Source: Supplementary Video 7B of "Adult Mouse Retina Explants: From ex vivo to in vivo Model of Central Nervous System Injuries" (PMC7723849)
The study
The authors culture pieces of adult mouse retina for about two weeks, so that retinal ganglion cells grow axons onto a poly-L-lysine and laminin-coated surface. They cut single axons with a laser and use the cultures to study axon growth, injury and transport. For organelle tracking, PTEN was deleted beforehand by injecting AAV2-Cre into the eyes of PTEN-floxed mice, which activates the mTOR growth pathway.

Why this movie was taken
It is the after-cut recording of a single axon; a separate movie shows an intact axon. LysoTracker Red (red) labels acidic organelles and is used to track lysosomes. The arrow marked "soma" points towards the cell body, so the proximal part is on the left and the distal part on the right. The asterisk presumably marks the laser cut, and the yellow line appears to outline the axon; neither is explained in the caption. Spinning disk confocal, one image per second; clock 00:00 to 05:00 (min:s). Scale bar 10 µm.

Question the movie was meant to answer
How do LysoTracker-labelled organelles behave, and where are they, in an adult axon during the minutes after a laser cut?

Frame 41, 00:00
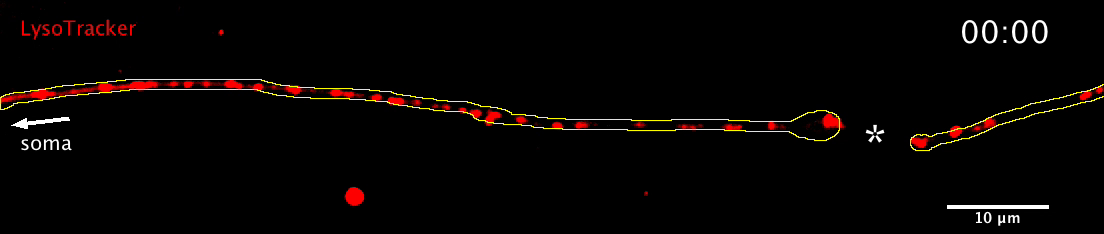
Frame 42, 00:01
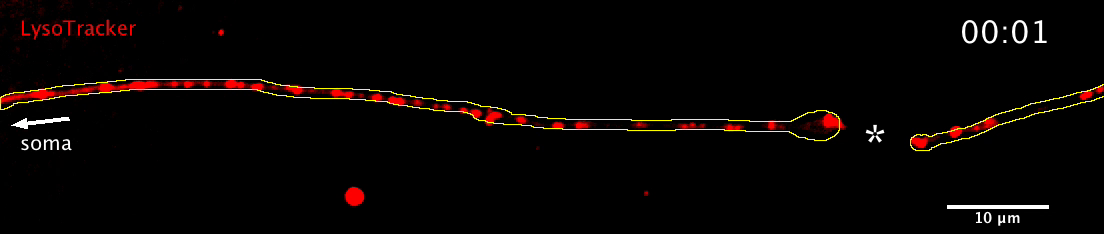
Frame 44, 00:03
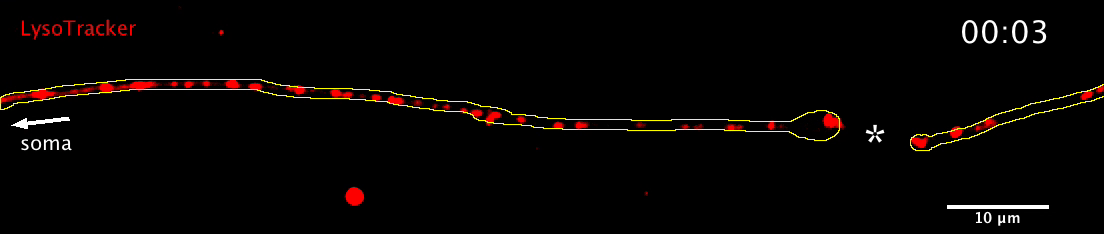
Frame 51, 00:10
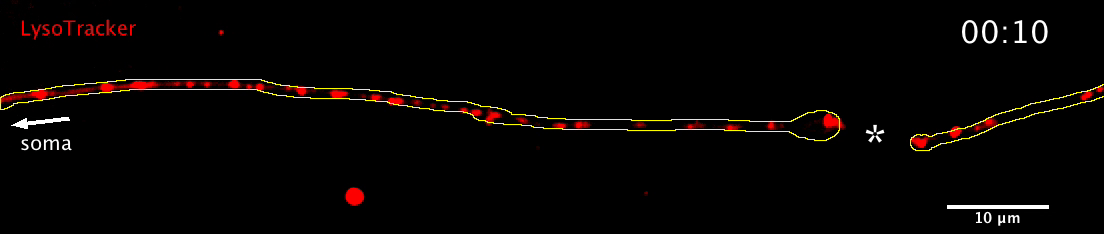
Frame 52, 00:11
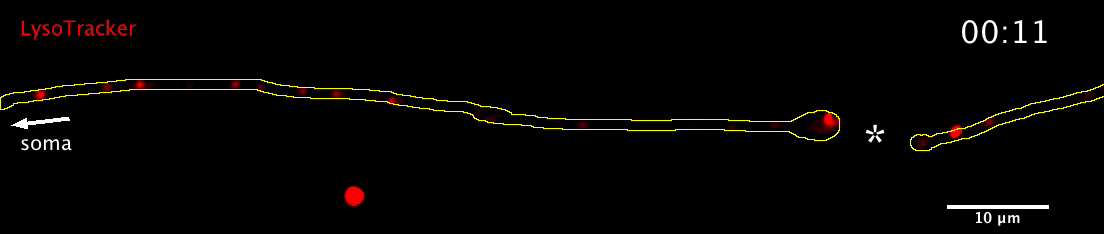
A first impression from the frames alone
Fast organelle traffic is absent in both severed pieces, even tens of µm from the cut. Frames: distinct acidic organelles keep their order and nearly their spacing for five minutes; none makes a sustained run in either direction. According to the notes, the companion intact recording, very probably of the same axon, shows runs at about 1-2 µm/s, mostly toward the soma. Inference: the stop extends far beyond the broken end and affects the piece still joined to the soma, so a spreading signal (calcium, ATP loss, microtubule or motor disengagement) is more likely than simple loss of track at the cut. Retrograde cargo on the proximal side still has a path home yet does not use it.

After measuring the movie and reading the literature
Acidic organelles stop moving after an axon is cut
In one cut mouse retinal axon, the acidic organelles that had been racing along it made no detectable fast runs for five minutes, in about 77 µm of the piece joined to the cell body and about 17 µm of the severed piece; the study had already measured this slowdown on the attached side in nine axons.

The cause cannot be tested here: there is no calcium, energy or microtubule signal, no sham pulse, and only one post-cut LysoTracker movie. What can be tested is whether traffic stops, and it does.

Before the cut, this adult retinal axon was busy. Its kymograph is crossed by long oblique tracks, mostly toward the cell body, with a median run speed of 1.45 µm/s. Shared debris and a shared kink show that the cut movie is the same axon. Over matched stretches, the same search found 43 fast runs before and one after on the proximal side, and 13 before and none after on the distal side. The one remaining hit is a five-point link; shuffling the frames produces zero to eight such hits. Artificial runs added to the movie were recovered almost always at 20 grey levels, whereas intact movers measure about 100; runs at 15 or less would be missed, and display gain differs between movies. The first 11 seconds are a weaker test, because the display is over-bright.

Stillness is not absolute. Thirty puncta moved a median of 0.20 µm, but six moved more than 1 µm, one of them a visible slow creep toward the soma, and two bulged sideways. The claim is therefore that fast runs are absent, in 1 of 1 filmed axon, along about 77 µm of proximal shaft and 17 µm of distal stump.

Inference: a break at one point should not hold soma-bound cargo tens of micrometres upstream, so something probably spread along the axon before recording began. Calcium, energy failure, microtubule loss and direct laser damage all remain open. Low jitter after the cut hinted at caged organelles, but an intact control punctum was as still. Mitochondria cannot help, since they barely move even before injury.

The result belongs to the source paper. Figure 5L-Q shows it, and in nine axons moving lysosomes fall from about 90% to 30%, with speeds below 0.06 µm/s and near-total pausing, over about 120 µm of proximal axon. The authors suggest microtubule depolymerisation. Related work found a partial, immediate arrest 500 µm upstream of an optic nerve crush, and a near-complete distal arrest by three hours in fly nerves, where proximal traffic instead rose. What is left is small: a short distal stump of one axon also stops, early.

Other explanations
1. Microtubule depolymerisation as main cause (the authors' reading): fits; no microtubule data shown. About 25%.
2. ATP loss or general collapse: fits a stop everywhere. Against: puncta keep LysoTracker signal and the proximal bulb gains label from about 170 s. About 15%.
3. Movers lost acidity and vanished, leaving the paused set: for, the profile resembles earlier paused sites (r 0.53 at 36 px); individual matching is weak (0.38 against null 0.24). Against, puncta are denser after the cut (35 against 19 per 100 µm), though display scaling and peak thresholds differ. Contributing, about 15%.
4. Laser light or heat rather than severing: no sham, so not excluded. About 10-15%.
5. Dim movers missed: runs at 15 grey levels or less would be missed. About 5%.
6. Frozen frames or drift: excluded.
Percentages overlap, since calcium could act through microtubules or energy.

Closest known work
PMC7723849 (source, opened): nearest; same arrest in proximal shaft, 9 axons. Only the distal stump is left unquantified.
PMC11134632 (opened): rat optic nerve crush in vivo; directly after crush motile LC3 vesicles halve and stationary ones rise 2.7-fold, 500 µm proximal, mainly retrograde loss. Differs in cargo, lesion and in being partial.
PMC3264548 (opened): Drosophila nerve crush; dense-core vesicle transport almost stops throughout the distal stump by 3 h but rises proximally; calcium waves within seconds. Same distal arrest, but opposite proximally and later.
PMC5258718 (abstract listing only, not opened): mitochondrial transport after two-photon axotomy in zebrafish.
Left as new: only that about 17 µm of distal stump in one axon is arrested within the first five minutes of recording.

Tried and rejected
Frozen frames and drift. The single post-cut 'run' (at or below the shuffled rate). Dimming as the reason for no runs (excluded down to 20 grey levels; not below). Matching post-cut puncta to earlier paused sites (weak). Jitter as evidence of caging (one intact control punctum is equally still). Mitochondria as an independent test (stationary already). Sideways bulging puncta (real, two only, uninterpreted).

